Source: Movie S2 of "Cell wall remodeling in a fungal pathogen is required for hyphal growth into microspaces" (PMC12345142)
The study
The authors grow the plant-pathogenic fungus Fusarium oxysporum in a PDMS microfluidic device with very narrow channels, and compare the wild type with isogenic gene deletion mutants to ask which cellular pathways matter for hyphal growth in confined spaces.

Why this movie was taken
It films the fmk1Δ mutant (printed as "fmk1D"), which lacks Fmk1, the MAP kinase of the invasive growth pathway. Microconidia were loaded at the device centre, with liquid potato dextrose broth supplied by a pump at 25°C. Images are greyscale transmitted light (20× objective), with no fluorescent marker. One view shows two channels, one above the other; each has a wider space on the left that tapers into a narrow channel, which opens into a wider space on the right. Channels measure about 1.4 µm wide; wild-type hyphae average about 4.3 µm. One frame every 20 min, 28 h in total; the printed clock is h:min. Scale bar 20 µm.

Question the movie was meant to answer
How do hyphae lacking Fmk1 behave when they meet a channel narrower than themselves?

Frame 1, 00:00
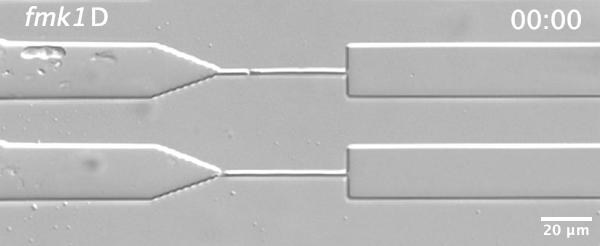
Fusarium oxysporum grows by tip extension. Turgor pushes on a soft apical wall, while motors carry secretory vesicles along microtubules and actin to the apex, where the Spitzenkörper directs them into new membrane and wall. Behind the tip the wall is cross-linked and stiff, so hyphal width is normally set at the apex. To enter a channel of about 1.4 µm, a hypha of wild-type width would have to remodel its apex to about a third of its normal diameter while keeping polarity and wall synthesis going, much as it might in squeezing between plant cells.

Fmk1 is a MAP kinase known from other work to be needed for invasive growth, including cellophane penetration and plant infection, but largely dispensable for ordinary vegetative growth. The experiment therefore asks whether passing a constriction draws on that invasive programme or only on the basic tip-growth machinery.

For now, no hypha has reached either constriction. The upper wide space holds one lobed body, roughly 17 µm long and 5 µm wide, which is probably a swollen or germinating microconidium, or a few conidia touching; a still frame cannot tell these apart. No clear fungal cell is visible in the lower wide space, and both far chambers are uncolonised, so any hyphae seen there later will have had to arrive by growth.

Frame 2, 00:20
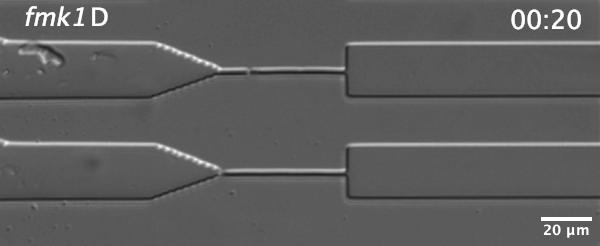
The fungal body in the upper wide space is probably starting to germinate. A short outgrowth, about 3-4 µm long, now projects from its middle toward the chamber interior, where none was clear at 00:00. It could be an emerging germ tube, though touching conidia could give a similar outline. Meanwhile the end nearest the constriction swings about 3-4 µm away from the side wall, while the opposite end hardly moves. End to end the body still measures roughly 18 µm, so this swing looks less like growth than like a loosely attached end, or a touching conidium, pivoting in the medium flow. A single 20 min step cannot separate these fully.

Both constrictions and far chambers remain empty of hyphae, so the mutant has not yet been tested by confinement. The overall darkening is a change in illumination and says nothing about the cells. If the outgrowth is a polarised tip, it should keep lengthening in the next frames.

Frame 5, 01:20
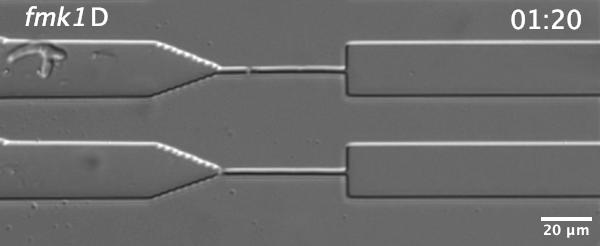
The fungal body is a living germling, and it is now growing by polarised tip extension at two apices. One germ tube lengthens along the side wall, away from the constriction, and begins to curve off it. The other, the short outgrowth seen at 00:20, pushes from the middle of the body across the chamber toward the opposite wall. Each gains about 5-6 µm over the hour. The end nearest the constriction swings back by about 2 µm by 00:40 and then barely moves, so its earlier tilt was a passive shift and did not lead to growth. The two tubes, in contrast, lengthen steadily at their tips.

Each tip is probably maintaining its own vesicle supply and site of wall synthesis. Whether both tubes come from one conidium or from touching neighbours remains unclear. Losing Fmk1 evidently does not block polarity or outgrowth in open space, which fits its known dispensability for vegetative growth. Neither apex is heading for the constriction, and both narrow channels and far chambers remain empty, so confinement is still untested.

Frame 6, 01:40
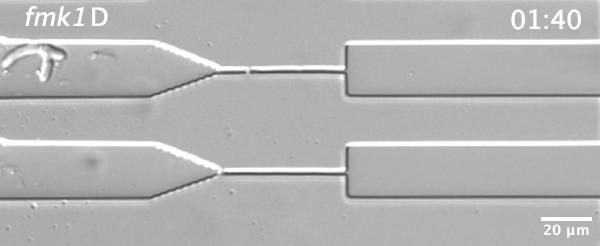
Both germ tubes of the upper germling keep extending at their tips. Each gains roughly 1.5-2 µm in 20 min, close to the pace of the previous hour, while the swollen end nearest the constriction stays put. This small step is near the limit of what one interval can resolve, but its direction matches the earlier growth, so two apices are probably still active, each with its own supply of wall-building vesicles. The tube that ran along the side wall now bends away from it toward the chamber interior, so its axis is not simply set by following the wall.

The fmk1Δ germling therefore sustains polarity at both tips without Fmk1, but neither tip points toward the constriction. A faint curved outline at the far end of the lower wide space could be a conidium or debris; the brighter illumination makes it hard to judge. Both narrow channels and far chambers remain uncolonised.

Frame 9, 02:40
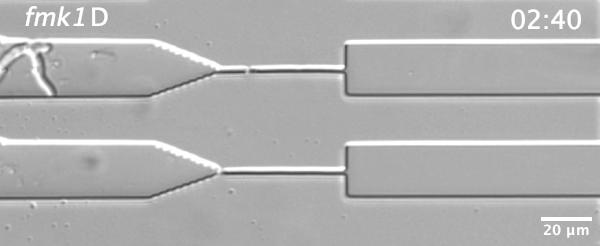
The germ tube crossing the upper chamber keeps extending at its tip and meets the opposite side wall. It goes from about 12 to 20 µm in the hour, advancing roughly 3 µm per 20 min until it is at the wall by 02:20.

In the last 20 min the whole germling turns. The swollen end shifts about 5 µm away from the constriction, while the tip, now at the wall, moves about 2 µm toward it, so the tube slants across the chamber. The tube still gains about 2 µm during this step. Turgor-driven extension against an unyielding wall probably levered a weakly anchored germling around, though medium flow or growth of the other tube, whose tip has left the view, could contribute.

The fmk1Δ tip neither stalls nor visibly swells at this first contact. A flat wall does not require narrowing, however, so confinement remains untested; both constrictions and far chambers are still empty.

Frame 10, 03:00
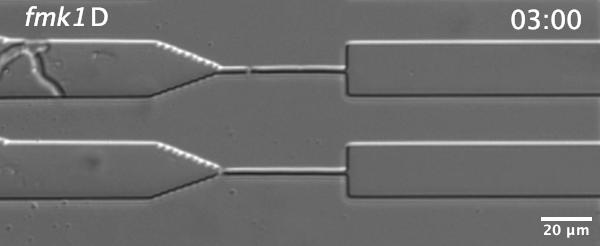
The fmk1Δ germ tube keeps extending after reaching the side wall, and its tip is now being redirected along that wall toward the constriction. The contact point moves about 3-4 µm that way in 20 min, and the tube gains roughly 2-3 µm, close to its pace before contact. Unlike in the previous step, the swollen end hardly shifts, so the germling is no longer turning as a whole. Instead, the half of the tube nearest the tip now bends toward the constriction.

Continued wall insertion at the apex, driven outward by turgor against a barrier that does not yield, probably makes the tip slide while the young tube behind it flexes. A reoriented Spitzenkörper could also steer the apex, but this contrast does not reveal it. The mutant therefore tolerates contact and deflection without stopping, although the tip still has not had to narrow. Both constrictions and far chambers remain uncolonised.

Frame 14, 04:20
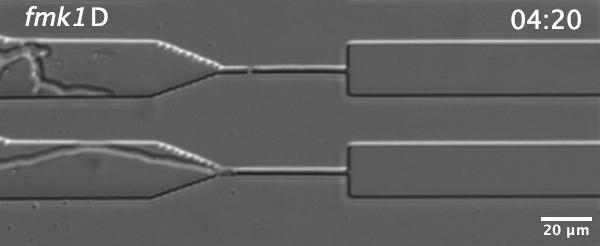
A second fmk1Δ hypha now brings the mutant to its first confinement test. It enters the lower wide space from outside the view by 03:20, and its tip advances roughly 25-30 µm per 20 min, about five to ten times faster than the upper germ tube. Such speed probably reflects a longer hypha supplying its apex with vesicles from a large volume of cytoplasm.

At 04:00 the tip meets the tapering wall; by 04:20 it has slid along it to the constriction and probably entered by a few µm. Meanwhile the shaft swings across the chamber and bows against the opposite wall, as expected if growth thrust loads it in compression, though flow could help. Whether the apex has narrowed and can keep going is not yet clear.

The upper germ tube, following the wall, gains about 19 µm and speeds up to 5-6 µm per 20 min. A short outgrowth at its bend, probably a lateral branch, suggests a new polarity site.

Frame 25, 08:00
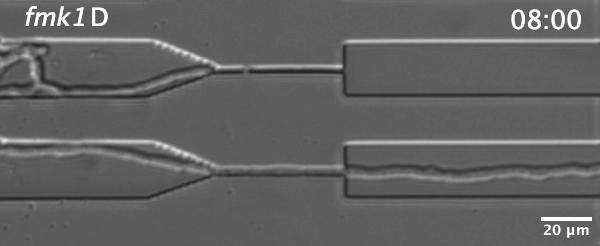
The lower fmk1Δ hypha passes its confinement test. By 05:00 its tip has crossed the roughly 50 µm channel and emerged about 20 µm into the far chamber. It averages some 33 µm per 20 min through the passage and keeps that pace until it leaves view by 06:00. The apex therefore remodels, keeps its polarity and recovers a wider form without Fmk1, so the basic tip-growth machinery is probably sufficient here. Behind the tip, the confined segment broadens from about 2.4 to 3.1 µm between its visible edges by 07:00, against about 2 µm for the still empty upper channel, and part of it bows outward. Turgor is probably stretching the elastic PDMS. The emerged hypha also thickens, and from 07:20 a small lateral bump may mark a new branch site.

The upper hypha behaves differently. It gains about 7 µm per 20 min until 05:40, then slows to roughly 1-3 µm as it follows the taper, reaching the channel mouth by about 07:40. At 08:00 its broad tip is there without visible entry. Weaker cytoplasmic supply or wall contact could explain this, but not loss of Fmk1 alone. The outgrowth at its bend lengthens away from the constriction, confirming a lateral branch.

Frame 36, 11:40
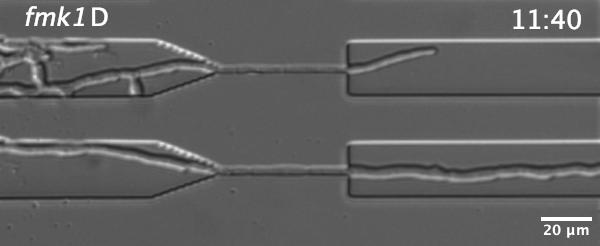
The upper fmk1Δ hypha also passes its confinement test, after a pause. Its tip is still at the channel mouth at 08:20, is about 4-5 µm inside by 08:40, occupies about 22-24 µm of the channel by 09:20 and emerges by 10:20. It averages 10-11 µm per 20 min inside, faster than its approach, then 8-9 µm outside until slowing to about 5 µm in the last step, reaching about 36 µm into the far chamber. The delay therefore probably lies in reshaping the apex at entry; once narrowed, growth is channelled along one axis. The confined segment then broadens from about 2.0 to 2.7 µm between its edges, as the lower one did. The emerged tip widens again and keeps its direction. Two passages now support the view that Fmk1 is dispensable here.

Behind the constriction, a lateral branch appears by 10:00 on the side facing the wall. As it lengthens to about 8 µm, the shaft lifts off by a similar distance, so the branch probably pushes against the wall like a strut, though compression of the shaft could help. Another hyphal tip advances toward the constriction along the opposite wall. The lower hypha's bump has not grown out, which weakens its reading as a branch.

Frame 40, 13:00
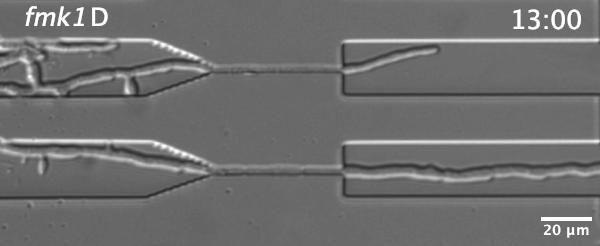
The upper fmk1Δ hypha nearly stops extending beyond the constriction, although its tip lies in open medium. It gains only about 3 µm in 80 min, mostly by 12:00, after growing 8-9 µm per 20 min. The narrowed segment may limit cytoplasm and vesicle supply, but damage or a septum closing it off could also explain the arrest. Passing the channel without Fmk1 therefore does not guarantee sustained growth afterwards.

The lower hypha instead sets up new polarity sites behind its constriction. A lateral branch is a bump by 12:20, then extends about 2-3 µm per 20 min to roughly 7 µm. A shorter outgrowth appears beside it, and by 12:40 another probably bridges the shaft and the near wall. These older segments can still soften their walls and direct vesicles locally; the far-chamber bump remains unchanged.

In the upper wide space, the other tip advances slowly along its wall, about 6 µm in all. The strut-like branch no longer lengthens or lifts the shaft.

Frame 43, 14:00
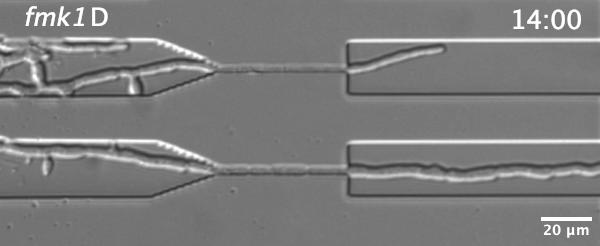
The fmk1Δ hyphae are now nearly static. Once the slow drift of the whole view is discounted, the upper hypha's tip beyond the constriction gains no measurable length in the hour, so its near-stop has become an arrest. The lower hypha's lateral branch also stalls at about 7-8 µm, and the shorter outgrowth beside it does not lengthen. Only the tip following the opposite wall of the upper wide space still seems to advance, by about 1-2 µm in total.

This weakens my earlier idea that the narrowed segment alone starves the upper apex, because the lower branch and the slowing wall-following tip lie before their constrictions. A shared limit, such as less nutrient or oxygen reaching these channels, or vesicle supply favouring tips outside the view, could explain the slowdown more simply. Local septation or damage could still contribute to the far-chamber arrest. Neither hypha visibly collapses, so the arrest need not mean death.

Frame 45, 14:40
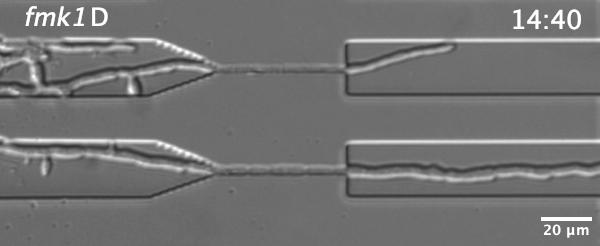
The upper fmk1Δ hypha resumes tip extension beyond its constriction. Its apex gains about 2 µm by 14:20 and slightly more by 14:40, 4-5 µm in all, and now reaches or nearly touches the side wall. What I called an arrest at 14:00 was therefore a reversible pause. The apex evidently kept, or re-established, its polarity, turgor and wall synthesis, which argues against lethal damage or permanent closure by a septum. Even so, it grows at only about a quarter of its pace just after emergence.

The tip following the opposite wall of the upper wide space also speeds up, gaining 3-4 µm. Recovery on both sides of the constriction favours a shared limit that has eased, perhaps nutrient delivery or vesicle supply within the upper hyphae, if these are connected. The lower hypha's lateral branch stays stalled at about 7-8 µm, so the relief is not uniform; its vesicles may be going to tips outside the view.

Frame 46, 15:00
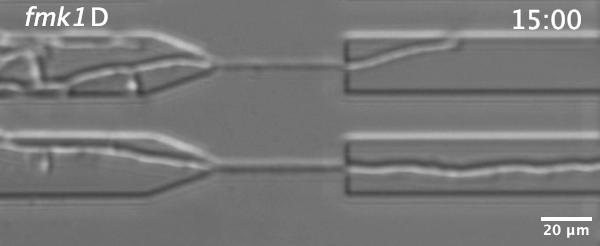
The fmk1Δ hyphae show no clear change in behaviour over these 20 min. The whole view has gone out of focus, chamber walls included, so the thinner-looking lower hypha beyond the constriction and the bright spot in the upper strut-like branch are not evidence of shrinkage, lost turgor or a new organelle.

The upper apex in the far chamber appears to have gained about 1 µm where it meets the side wall, and the tip following the opposite wall of the upper wide space about 2 µm. Both are near the limit set by the blur, but their direction fits the slow tip extension that resumed by 14:20. If real, the far-chamber apex may be slowing slightly as it is deflected along the wall, though one blurred step cannot show this. The lower hypha's lateral branch remains stalled at about 7-8 µm, so growth still seems uneven between the two hyphae. Neither hypha visibly collapses or retracts from its constriction.

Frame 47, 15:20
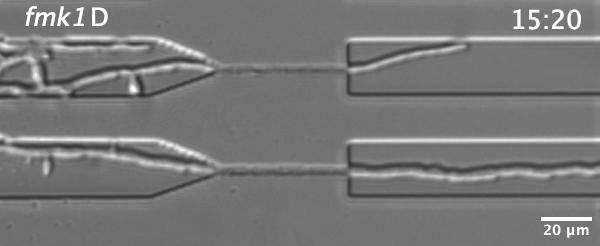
The two active fmk1Δ tips in the upper channel keep extending slowly. Once the shift of the view is discounted, the far-chamber apex and the tip following the opposite wall of the wide space each gain about 2-3 µm, though blur in the previous frame makes those figures approximate. The far-chamber apex is now advancing at a shallow angle against the side wall, so the slowing I suggested at 15:00 is not supported. Its narrowed segment evidently still allows enough turgor and vesicle supply for tip growth, without Fmk1.

With focus restored, the lower hypha beyond its constriction shows its former width, so it has kept its shape. Its lateral branch remains stalled, while the short bridge to the near wall is clearly resolved.

The bright spot at the wall end of the strut-like branch persists in focus, so blur alone did not create it. It may be an apex flattened or swollen against the wall, but refractile contents are also possible.

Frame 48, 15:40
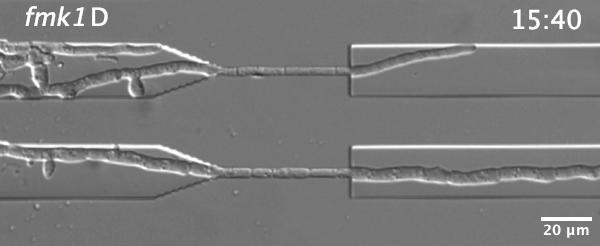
The two upper fmk1Δ tips keep extending slowly. Once the view's shift is discounted, the far-chamber apex gains about 2 µm, sliding along the side wall. The tip following the opposite wall of the wide space gains roughly 2-3 µm, though sharper focus makes that figure approximate, and is now where the taper begins.

The sharper focus also reveals the lower hypha's stalled lateral branch as an ovoid body, about 8 µm long and 4-5 µm wide, on a narrow neck. That outline could be a swollen, arrested branch, or a microconidium forming on a short phialide; in other work, F. oxysporum microconidia are ellipsoidal and form on such cells (PMC3448628). Its lack of further growth fits either.

Granular, probably vacuolated contents appear in both hyphae, with thin transverse lines across their narrowed segments, more numerous in the lower one. These are probably septa, though vacuole boundaries are possible, and they may have formed long ago, unseen. In other filamentous ascomycetes, septal pores let cytoplasm through. If the upper line is a septum, continued growth beyond it suggests its pore is open.

The strut-like branch has a narrow neck and a bulbous end pressed against the wall, so the bright spot was probably the edge of a swollen apex rather than refractile contents.

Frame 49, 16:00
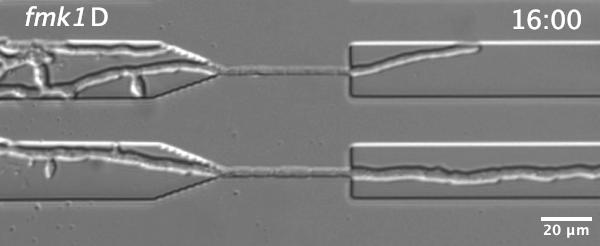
The upper fmk1Δ hypha keeps feeding slow tip extension beyond its constriction. With the view's small shift discounted, its far-chamber apex gains about 2 µm, still following the side wall, which matches the pace since growth resumed at about 14:20. This steadiness suggests that turgor and wall-building vesicles still reach the apex, either through the narrowed segment or from cytoplasm already beyond it. The tip following the opposite wall of the wide space gains perhaps 1-2 µm along the taper, near the limit of what can be resolved here. The lower hypha's lateral branch remains stalled, so growth is still uneven between the two hyphae.

The focus has changed again, so the apparent loss of granular contents and of the transverse lines in both narrowed segments does not mean that vacuoles or septa have gone. Both hyphae keep their course through the channels with no visible collapse or retraction.

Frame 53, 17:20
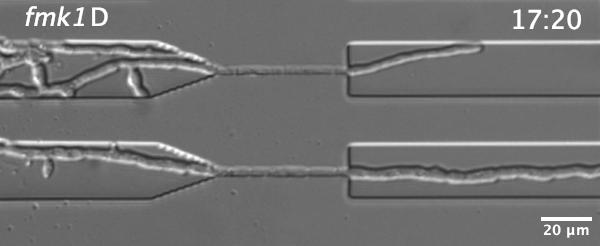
The upper fmk1Δ hyphae now put more growth into sites before the constriction than beyond it. The tip following the opposite wall rounds into the taper by 16:20 and runs along it to lie against the older hypha near the channel mouth, gaining roughly 12-16 µm, faster than before. The far-chamber apex gains only about 1.5 µm, all of it by 16:40, and then shows no measurable extension. Vesicle supply may be favouring tips upstream, though contact with the side wall could also stop that apex.

The strut-like branch, which I took to have stopped by 13:00, has lengthened again by about 3 µm, mostly by 16:40. Its foot slides toward the constriction while the shaft rises by a similar amount, bending more sharply where the branch attaches. Matching growth and lift strengthen the view that turgor-driven branch growth pushes the shaft off the wall.

The lower branch stays stalled. Transverse lines and rounded, probably vacuolar contents reappear with focus, so they had not been lost.

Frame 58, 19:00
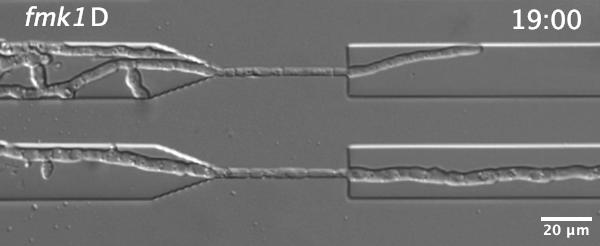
The fmk1Δ hyphae have almost stopped extending on both sides of the constrictions, while their older segments become more vacuolated. The upper far-chamber apex gains no measurable length in 100 min. The tip that ran along the taper stays against the older hypha near the channel mouth, which that hypha already occupies. The strut-like branch and the lower lateral branch also hold still. Because the stop spans both sides, a shared limit such as falling nutrient supply fits better than the constriction alone, though wall contact could hold the upper tips.

Rounded contents become clearer along the lower hypha and, from about 17:40, where the upper shaft leaves the wall. Sharper focus explains part of this, but vacuoles probably are enlarging, as in ageing or nutrient-limited hyphae of other fungi. That could maintain volume and turgor with little new cytoplasm. Several transverse lines, probably septa, now show in the upper narrowed segment too; whether their pores are open is unknown. Neither hypha collapses, so this looks like quiescence rather than death.

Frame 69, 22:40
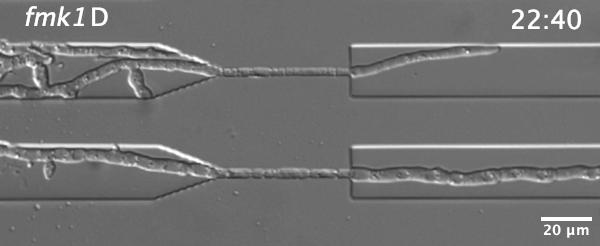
The upper fmk1Δ hypha stays still until 22:00, then resumes tip extension beyond its constriction. Its far-chamber apex has gained no measurable length since about 16:40, more than five hours, then extends about 5 µm along the side wall by 22:40, slightly faster than during its earlier recovery. The quiescence was therefore reversible: this apex kept, or rebuilt, polarity, turgor and wall synthesis. Because it restarts while still against the wall, wall contact alone cannot explain the stop. The new end looks narrower than the tube behind it, perhaps because vesicle supply is limited.

The wall-following tip, strut-like branch and lower lateral branch remain static, so a simple easing of a shared nutrient limit fits poorly; local supply is probably being directed to this apex. Rounded, probably vacuolar contents also become clearer in the upper shaft and its far-chamber segment, though focus contributes. In other fungi, expanding vacuoles can push cytoplasm toward tips, allowing growth with little new cytoplasm; that is possible here, but no flow is resolved.

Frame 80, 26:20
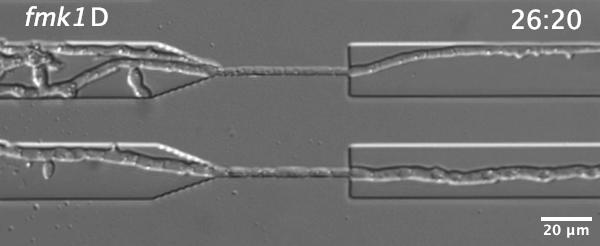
The upper fmk1Δ hyphae return to sustained growth on both sides of the constriction. The far-chamber apex extends about 36 µm along the side wall by 24:40, speeding up from roughly 5-6 to 6-7 µm per 20 min, and leaves view by 25:00. That approaches its pace just after emergence, so the narrowed segment and its probable septa do not permanently cap growth.

The tip that followed the opposite wall also restarts, from about 23:00. It wedges between the taper and the older hypha, advancing several µm to the occupied channel mouth by about 25:00. The older hypha is displaced by about 0.8 µm, and the outer outline bulges about 1.3-1.5 µm beyond the former wall edge. Turgor-driven growth is probably prising hypha and elastic PDMS apart without Fmk1, though slipping under the wall is possible. It does not visibly enter the channel.

Behind the far apex, short bumps form on the side facing open medium: one by 24:00, a second by 24:40 and another farther along by 25:40. Each stays fixed and reaches only 1-2 µm, so they are probably new polarity sites, either branch initials or short conidium-forming pegs; no conidia are visible on them.

In the wide space, outgrowths spread from the tangle near the old bend. The strut-like branch and lower lateral branch remain static.

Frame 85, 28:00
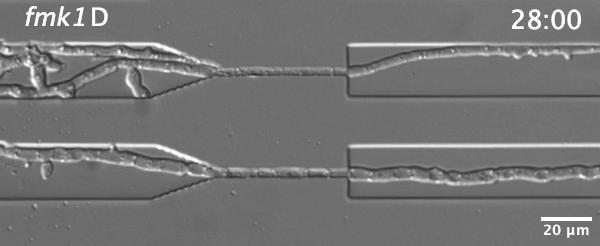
The fmk1Δ hyphae have become nearly static again within the view. The outgrowths from the upper tangle, the strut-like branch and the lower lateral branch gain no measurable length in 100 min, and the tip wedged at the occupied upper channel mouth makes no clear further advance. The bumps beyond the upper constriction also stay at 1-2 µm. Having stalled for over two hours, they look less like active branch initials, though short pegs or dormant polarity sites remain possible; no conidia are visible on them. The leading tips are out of view and may still be growing.

Rounded, probably vacuolar contents and transverse lines, probably septa, persist in the shafts and narrowed segments. Changing focus could explain their clearer edges, so further vacuolation is not established. Neither hypha collapses or retracts.

Overall, both hyphae that met an empty channel crossed it and grew on, one after a pause at entry; a third tip met one already filled and did not visibly enter. Fmk1 is therefore not strictly required for passage, which probably relies on basic tip growth; without wild type here, a subtler role in speed or efficiency remains possible.

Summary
Fusarium hyphae grow by turgor and vesicle delivery at a polarised apex, which must narrow to enter these channels. By 01:20 an fmk1Δ germling was extending from two tips. One met the side wall by 02:20 and was deflected toward the constriction without stopping. A faster hypha entered the lower chamber by 03:20, reached its constriction at 04:20 and had emerged by 05:00. The upper hypha was at its channel mouth by about 07:40, was a few µm inside by 08:40 and emerged by 10:20. Both regained a wider form, and both confined segments then broadened, probably stretching the PDMS.

Growth then became intermittent. The upper far-chamber apex paused around 12:00–14:00, grew slowly until about 16:20, and held still from about 16:40 to 22:00. It resumed by 22:20 and left view by 25:00. From 23:00 a third tip wedged between the taper and the older upper hypha. Older segments developed rounded, probably vacuolar contents and probable septa. By 28:00 visible growth had nearly ceased without collapse. Shifting nutrient or vesicle supply is probably responsible, but was not measured.

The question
Hyphae lacking Fmk1 enter a channel narrower than themselves, grow through it and continue beyond. Both hyphae that met an empty channel succeeded. The lower passed between 04:20 and 05:00 at about 33 µm per 20 min, without a resolved delay. The upper paused at the mouth (about 07:40–08:20), then passed at 10–11 µm per 20 min. Neither pace is clearly impaired: three wild-type germlings in the paper's companion movie crossed at roughly 4–10 µm per 20 min, and F. oxysporum in similar 1 µm channels averaged about 28 µm per 20 min (PMC8092280).

The movie clearly shows that Fmk1 is not strictly required for passage. It answers only partly how well the mutant performs: there are two passages, starting ages and distances differ from the wild type, and frames are 20 min apart.

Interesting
1. The upper far-chamber apex repeatedly stops and restarts. A wild-type hypha in the companion movie also stalled beyond its channel for about three hours (13:40–17:00) and recovered, so this need not reflect loss of Fmk1. Local vesicle supply, septal plugging or nutrient changes could switch it. Labelled vesicles and Woronin bodies, with controlled medium flow, would separate these.

2. The mutant pushes its surroundings. A lateral branch against the wall lengthens as its parent shaft lifts off by a similar distance (10:00–11:40, and again by 17:20), and a third tip at the taper displaces the older hypha by about 0.8 µm while the outline bulges past the wall (23:00–25:00). Turgor-driven growth is the probable cause; I am fairly confident of the movements, less of the forces. Ablating the branch, or using deformable pillars, would test it.

3. Transverse lines, probably septa, divide both narrowed segments, with rounded contents nearby. Similar lines and broadening occur in the wild type's channels, so neither needs loss of Fmk1. Whether confinement or age promotes them is unknown. Staining walls and vacuoles in age-matched wide and narrow segments, and photobleaching a cytoplasmic marker, would test identity and pore opening.

